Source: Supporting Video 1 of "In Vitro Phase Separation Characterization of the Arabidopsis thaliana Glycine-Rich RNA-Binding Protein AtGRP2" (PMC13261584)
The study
The authors purify the plant RNA-binding protein AtGRP2, made in E. coli as a fusion to the fluorescent protein mEGFP, and test in a cell-free system how it separates into condensates (protein-rich droplets) and what affects this.

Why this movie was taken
It is part of describing the material state of full-length AtGRP2 condensates. There are no cells. Single panel, grey-scale, with no fluorescence colour; the shaded relief look fits the DIC (transmitted light) imaging at 100× listed in the methods, but the mode is not stated for this movie. The rounded objects are AtGRP2 condensates. The exact mix is not stated for this movie; assays generally used 10–20 µM protein in pH 7.5 buffer with a crowding agent such as PEG, at room temperature, in coated chambers. The paper describes a time course over 1 h; frame interval, exact start time and scale are not given, and no clock or scale bar is visible.

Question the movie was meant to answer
How do AtGRP2 condensates behave over time, including their shape, their movement and what happens if they meet?

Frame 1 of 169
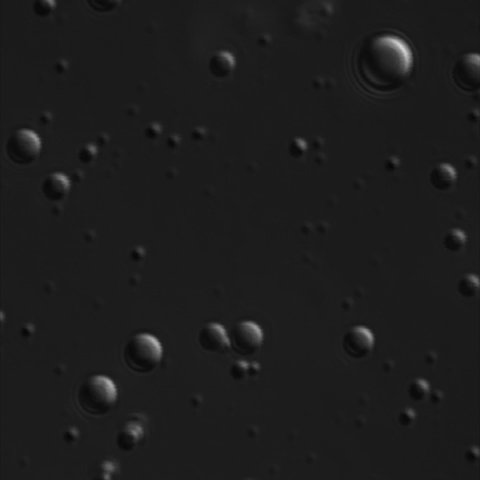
Purified AtGRP2 has already phase-separated here: protein-rich condensates sit in a dilute protein solution, and they stand out because their denser interior bends light differently from the buffer. AtGRP2 is known to combine an RNA-binding cold-shock domain with flexible glycine-rich stretches and CCHC zinc fingers. Many weak contacts between such regions, probably strengthened by a crowder such as PEG, would hold the molecules together without locking them into a fixed structure. With no cell or energy supply, any change must come from passive processes: diffusion, settling, wetting of the chamber surface, coalescence, or exchange of protein through the dilute phase.

The condensates have smooth, circular outlines from the smallest to the largest, as expected if surface tension minimises their area, although a round shape alone cannot exclude a gel that rounded up before hardening. Their wide size range suggests that growth or fusion happened before filming. Blurred bodies lie outside the focal plane, so some may still be suspended or settling.

Two medium condensates lie side by side with a tiny one near their gap, yet keep separate outlines; they may not truly touch. The test is whether condensates that meet merge and relax into one sphere, as liquids do, or stay stuck together.

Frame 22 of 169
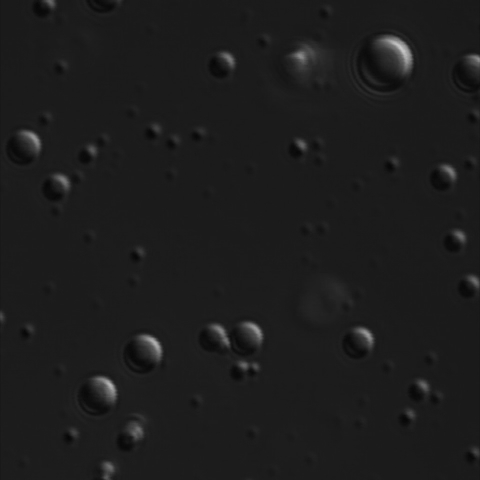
Two populations of condensates now separate by how they move. Nearly all the sharply focused ones keep their positions relative to each other, the smallest included. Free droplets that small should jiggle visibly by Brownian motion, so these have probably settled and stuck to the coated chamber surface. The blurred bodies do move, supporting the earlier idea that some condensates remain suspended. One now lies between a medium condensate and the largest one, becoming more distinct as it nears the focal plane, probably by sinking. Another appeared above the side-by-side pair, briefly sharpened, and is now faint again and displaced. If it is a single body, it is not simply settling; diffusion or gentle flow could carry it through different depths, though separate bodies could also have passed.

No fusion is visible. The pair keeps its two outlines and the settled condensates show no clear growth or shrinkage, so ripening or further wetting is too slow to detect here. Without clear contact, this does not show that they are solid.

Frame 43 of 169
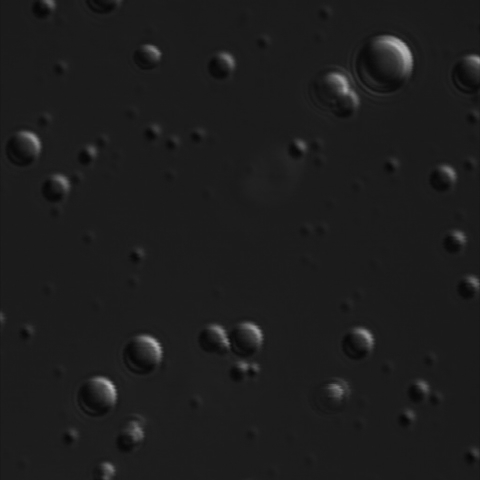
Suspended AtGRP2 condensates are sinking toward the settled layer, and this supplies the close encounters needed to test their liquidity. Beside the largest condensate, the blurred body I treated as one now resolves into a large and a smaller lobe. The two wander together while the smaller lobe swings around its partner at a nearly constant separation, about half the largest condensate's diameter. Shared steps with a changing orientation fit Brownian tumbling of an adhering pair better than two unrelated droplets crossing at different depths. Around frame 39 the pair stops abruptly next to the largest condensate and holds that place, so it has probably caught on the surface. Both outlines persist, with no rounding into one sphere: a thin layer of buffer may still separate the lobes, or a viscous interior may be slowing fusion.

Another condensate drifted in past the upper edge and has just come into sharp focus near a settled one. It was still shifting between the last sightings, so attachment is not shown. The faint body from above the side-by-side pair passed close to a settled condensate without merging, probably at a different height, and is now sharpening. The settled condensates stay put, supporting surface attachment.

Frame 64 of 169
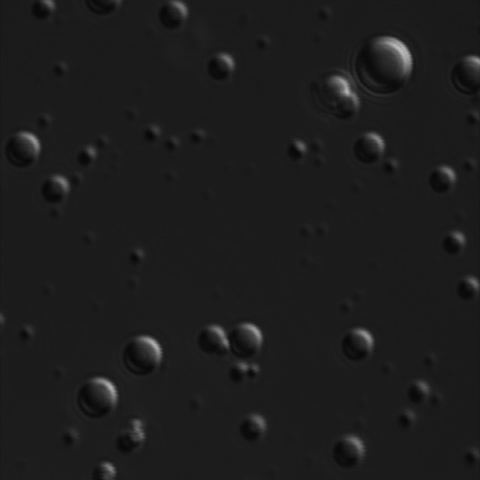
AtGRP2 condensates are landing and being captured by the chamber surface, adding to the settled layer. A large, faint body in the middle of the field contracted into a sharp circular condensate, slid closely past a small settled one without merging, then stopped beside a tiny settled neighbour. The blurred one among the lower condensates wandered, sharpened and stopped further down, and another came to rest below the side-by-side pair. Lateral wandering followed by arrest fits sinking with diffusion or weak flow, then adhesion.

The condensate that had sharpened near the upper edge blurred again, moved on and came to rest closer to that edge. A smaller one then wandered beside it, sharpening and blurring by turns and once almost at its rim, before fading into a haze. Coming into focus therefore does not by itself mean attachment, and a close approach does not mean capture or fusion: small condensates also move back up.

The two-lobed body beside the largest condensate has not moved, with both outlines still visible and no rounding. Since the lobes arrived as a tumbling pair, fusion between them is probably slow or blocked, and surface adhesion may now also hinder it. This does not prove the condensates are solid.

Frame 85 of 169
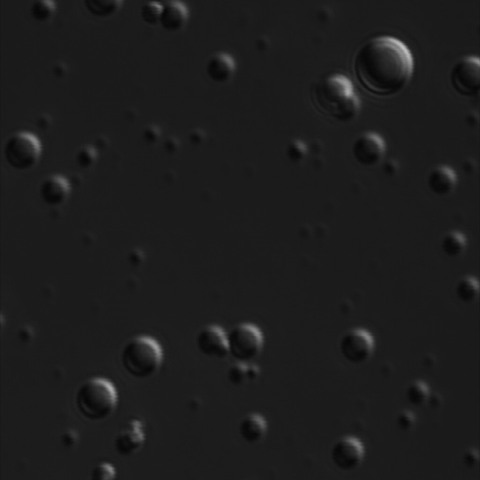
A small suspended AtGRP2 condensate repeatedly approaches a settled one near the upper edge without fusing or attaching. It first overlapped its neighbour in the image, then moved to one side, passed below, drifted clear, and returned sharply focused to the other condensate's rim. It moved by about its own diameter or more between the last sightings, so it is still free. Passing over and around a neighbour while sharpening and blurring fits diffusion or weak flow at changing heights. The neighbour kept its place, supporting my reading that it had attached there. Whether they touch now is not shown.

The two-lobed body beside the largest condensate has stayed in place throughout without rounding up. Its smaller lobe looks less distinct, but tiny condensates everywhere faded together at the start of the interval, so a focus shift is likelier than merging. A beaded cluster among the lower condensates also keeps its irregular shape. It is probably a condensate with smaller ones stuck to it, partly at another height; if they touch, they too relax slowly, but this does not settle the material state of the smooth condensates.

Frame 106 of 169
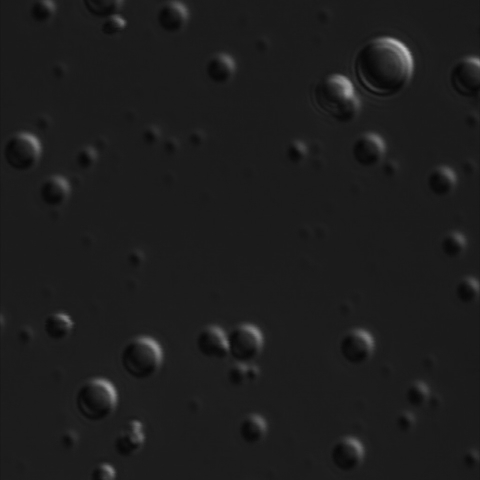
The close encounter near the upper edge ended in separation, not fusion. Straight after lying beside its settled neighbour, the smaller AtGRP2 condensate blurred, shifted away, sharpened next to another condensate at the field's edge and then left past that edge. The settled neighbour stayed single, round and of unchanged size, as expected if it gained no protein. The two had come rim to rim in the image, so either a layer of buffer kept them apart, they were at different heights, or the contact was too brief and weak to open a neck.

More suspended condensates are moving through. One wandered among the lower-left condensates and has come into focus above them. Another entered from the upper edge, passed close to both condensates there and is sharp below one of them. Both shifted between sightings, so neither is clearly attached. A third, to the left of the largest condensate, came briefly into focus at the edge and then spread into a broad haze, so it probably drifted away from the focal plane again; diffusion competes with settling for bodies this small.

The two-lobed body still has not rounded, and the beaded cluster keeps its shape, so fusion of these neighbours remains slow or blocked if they touch.

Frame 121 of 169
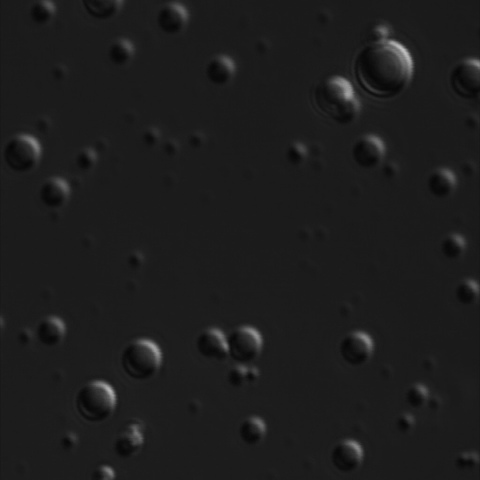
AtGRP2 condensates are still arriving at the surface layer, and two of them have stopped directly against others. A small condensate entered from beyond the upper edge, moved quickly toward the largest one and stopped against its rim. It has stayed there as a distinct bump, with no visible neck widening or rounding. If they truly touch, a film of buffer may still be draining between them, or the interface may resist fusion. The small one's blur suggests a different height, so it may only rest against the large one's curved side.

Near the lower right corner, a tiny condensate came down beside a tiny settled neighbour and stopped at once. The two are similar in size and focus, so they probably lie at the same height, and the notch between them persists. Liquid droplets this small would be expected to round up quickly once joined, so this is better evidence that contact does not bring rapid fusion, though a thin gap between them cannot be resolved.

The two condensates I left as unattached have now settled. One moved away from the body at the upper edge without merging and stopped in open space; the other shifted slightly and stopped above the lower-left condensates. No merger is visible, and the two-lobed body and side-by-side pair keep their outlines.

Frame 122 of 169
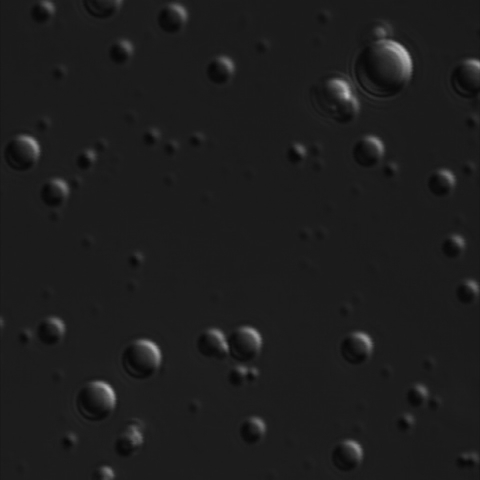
The AtGRP2 condensates did not visibly move, merge or change shape in this interval. Nearly every one changed appearance at once, which fits a focus adjustment rather than a change in the protein. Tiny condensates across the field became crisper, so the fading I noted earlier was probably also focal, and these droplets have not been dissolving or losing protein to larger ones at a detectable rate.

The shift does help with heights. As the small settled condensates sharpened, the bump against the largest condensate and the two-lobed body grew more diffuse, with stronger fringes. Both therefore probably extend above the surface layer, and the bump may rest against the large condensate's curved upper side. This weakens my suggestion that surface adhesion holds the two-lobed body in shape, and keeps overlap at different heights plausible. Its altered internal detail should not be read as fusion.

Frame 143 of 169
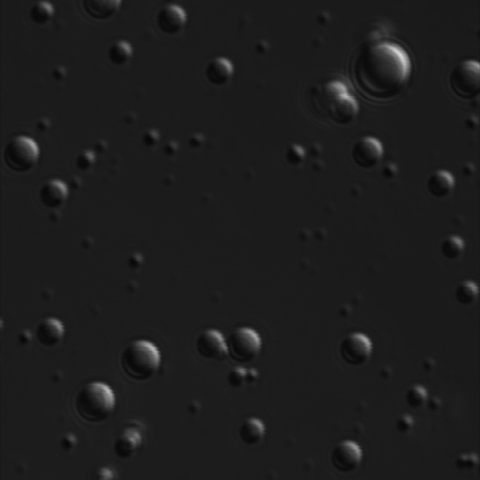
The settled AtGRP2 condensates have become almost static: none visibly merges, detaches or changes size over this interval, and no new body lands. Some material is still afloat, however. Very faint, broad hazes come and go over the small condensates at lower right and near the adjacent edge without sharpening, probably condensates well above the focal plane. Settling has therefore slowed rather than ended, and focusing closer to the surface also makes floating condensates harder to see.

The other differences appear early and then persist, which fits the end of the focus adjustment rather than a change in the protein. They strengthen the view that the two-lobed body consists of two separate condensates. The smaller lobe now shows a clear, rounded outline while its partner stays diffuse, so they probably lie at different heights, as in a tilted pair, and partly overlap in projection. The bump on the largest condensate has blurred further but remains in place, supporting its position on the upper side.

Long-lasting neighbours, including the side-by-side pair and the tiny pair at the lower right corner, still have not rounded together. If they touch, fusion is slow or blocked; if a buffer gap separates them, they say nothing about fluidity.

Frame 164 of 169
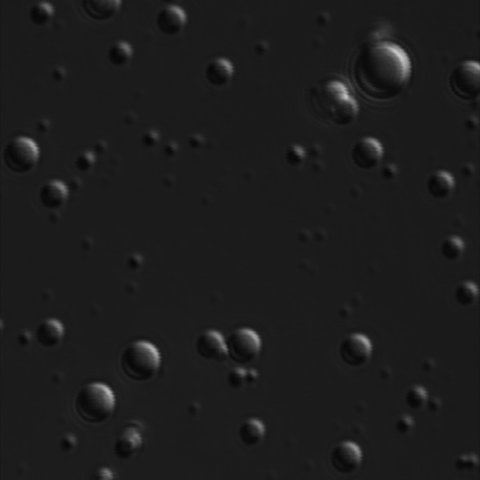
The settled AtGRP2 condensates remain static to the end of this interval while others continue to drift above them. The haze at lower right contracts, passes directly over a small settled condensate, then spreads again, drifts downward and is lost beyond the lower edge. Its contraction suggests that it briefly came nearer the focal plane. The condensate beneath keeps its place and outline, so crossing in the image was not contact. A second, smaller body wanders through the open area above the lower condensates, comes close to focus for one sighting and disappears. Neither attaches, so reaching the surface layer is now rare, though supply has not run out.

No fusion, detachment or measurable size change is visible among the settled condensates, so any coarsening by protein exchange is too slow to detect here. The side-by-side pair and the tiny corner pair keep two outlines. The two-lobed body keeps its waist, although its smaller lobe has lost some of its crisp outline; with its position unchanged, slight changes in focus or height are likelier than merging. The bump on the largest condensate also looks less distinct but persists as a haze, so its absorption is not shown.

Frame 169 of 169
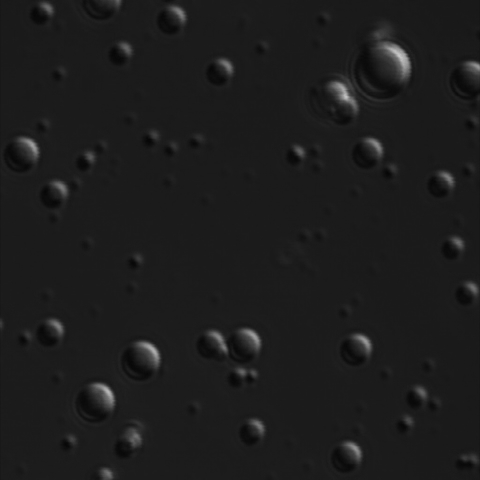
Another suspended AtGRP2 condensate appears to be crossing above the settled layer. A very faint haze emerges in the open central area, doubles back, then moves quickly across to end beside the tiny settled condensates to its right. If it is one body, it covers about three medium-condensate diameters in the last two frame steps while the surface layer stays still, so it is not attached. Its changing direction fits diffusion better than steady flow. It grows brighter and more compact on the way, so it may be approaching the focal plane, although it does not become sharp. This supports my view that some material remains suspended.

Among the settled condensates, nothing visibly fuses, detaches or changes size. The side-by-side pair, the two-lobed body, the tiny corner pair and the bump all persist to the end. The movie therefore shows round condensates settling and being held at the surface, with no merger seen in any close encounter. Rapid fusion of neighbours was not observed, but with real contact unproven, their material state remains open; internal mixing would need a test such as fluorescence recovery after photobleaching.

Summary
AtGRP2 had already phase-separated by frame 1, forming round condensates of many sizes, probably held together by many weak contacts between protein molecules under crowding. With no cell or energy supply, everything that followed must be passive. The sharply focused condensates, even tiny ones, kept their relative positions throughout, so they had probably stuck to the chamber surface. Blurred, suspended condensates wandered, sharpened and stopped among them, most clearly between frames 22 and 121, which fits sinking with diffusion or weak flow, then capture. A two-lobed body tumbled as a unit, stopped beside the largest condensate by about frame 40 and kept its waist to the end. Near the upper edge a small condensate came rim to rim with a settled one at frame 85, then moved away and left the field by frame 89. Around frame 115 a small condensate stopped against the largest one's rim and a tiny one stopped beside a tiny neighbour; both remained distinct. After the refocusing around frames 121–125 the settled layer was nearly static, although faint hazes to frame 169 suggest material still floating. The movie has no clock, so real rates are unknown.

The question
The movie answers this partly. Movement is clear: suspended condensates wander, and some stop while others drift away; settled ones stay put (frames 22–121, then static to 169). Shape is also clear: single condensates remain round, with no measurable growth, shrinkage or spreading. When condensates meet in the image, no fusion is seen. They pass over or around each other and separate (frames 55–64 and 72–89), or stop side by side and keep two outlines: the side-by-side pair from frame 1, the two-lobed body from about frame 40, and the tiny corner pair and the bump from about frame 115. True contact is unproven, so this shows that neighbours do not fuse readily here, but not whether the condensates are liquid, viscous or solid.

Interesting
First, close neighbours do not fuse, even when they travel as a pair or settle together. This could reflect a viscous or aged interior, a film of buffer, a resistant or charged interface, or simply no contact. In simulations, slow exchange between binding sites is enough to arrest merging (PMC11788481), but nothing here tests this for AtGRP2. Confidence that the outlines persist is high, but the cause is uncertain. Z-stacks, and bringing fresh or aged condensates together with optical tweezers, would separate these explanations.

Second, condensates stop on the coated surface yet stay round from above. This could mean adhesion at a small contact patch without much wetting. Confidence in arrest is fairly high, but low for weak wetting, because contact angles are not visible. Side-view confocal imaging and different coatings would test it.

Third, tiny condensates survive near much larger ones; those that faded sharpened again at frame 122. Ripening through the dilute phase may be slow because little AtGRP2 is dissolved or because molecules leave slowly. Confidence is moderate, given the unknown duration. Calibrated long-term tracking, dilute-phase concentration measurements and whole-condensate photobleaching would test this.

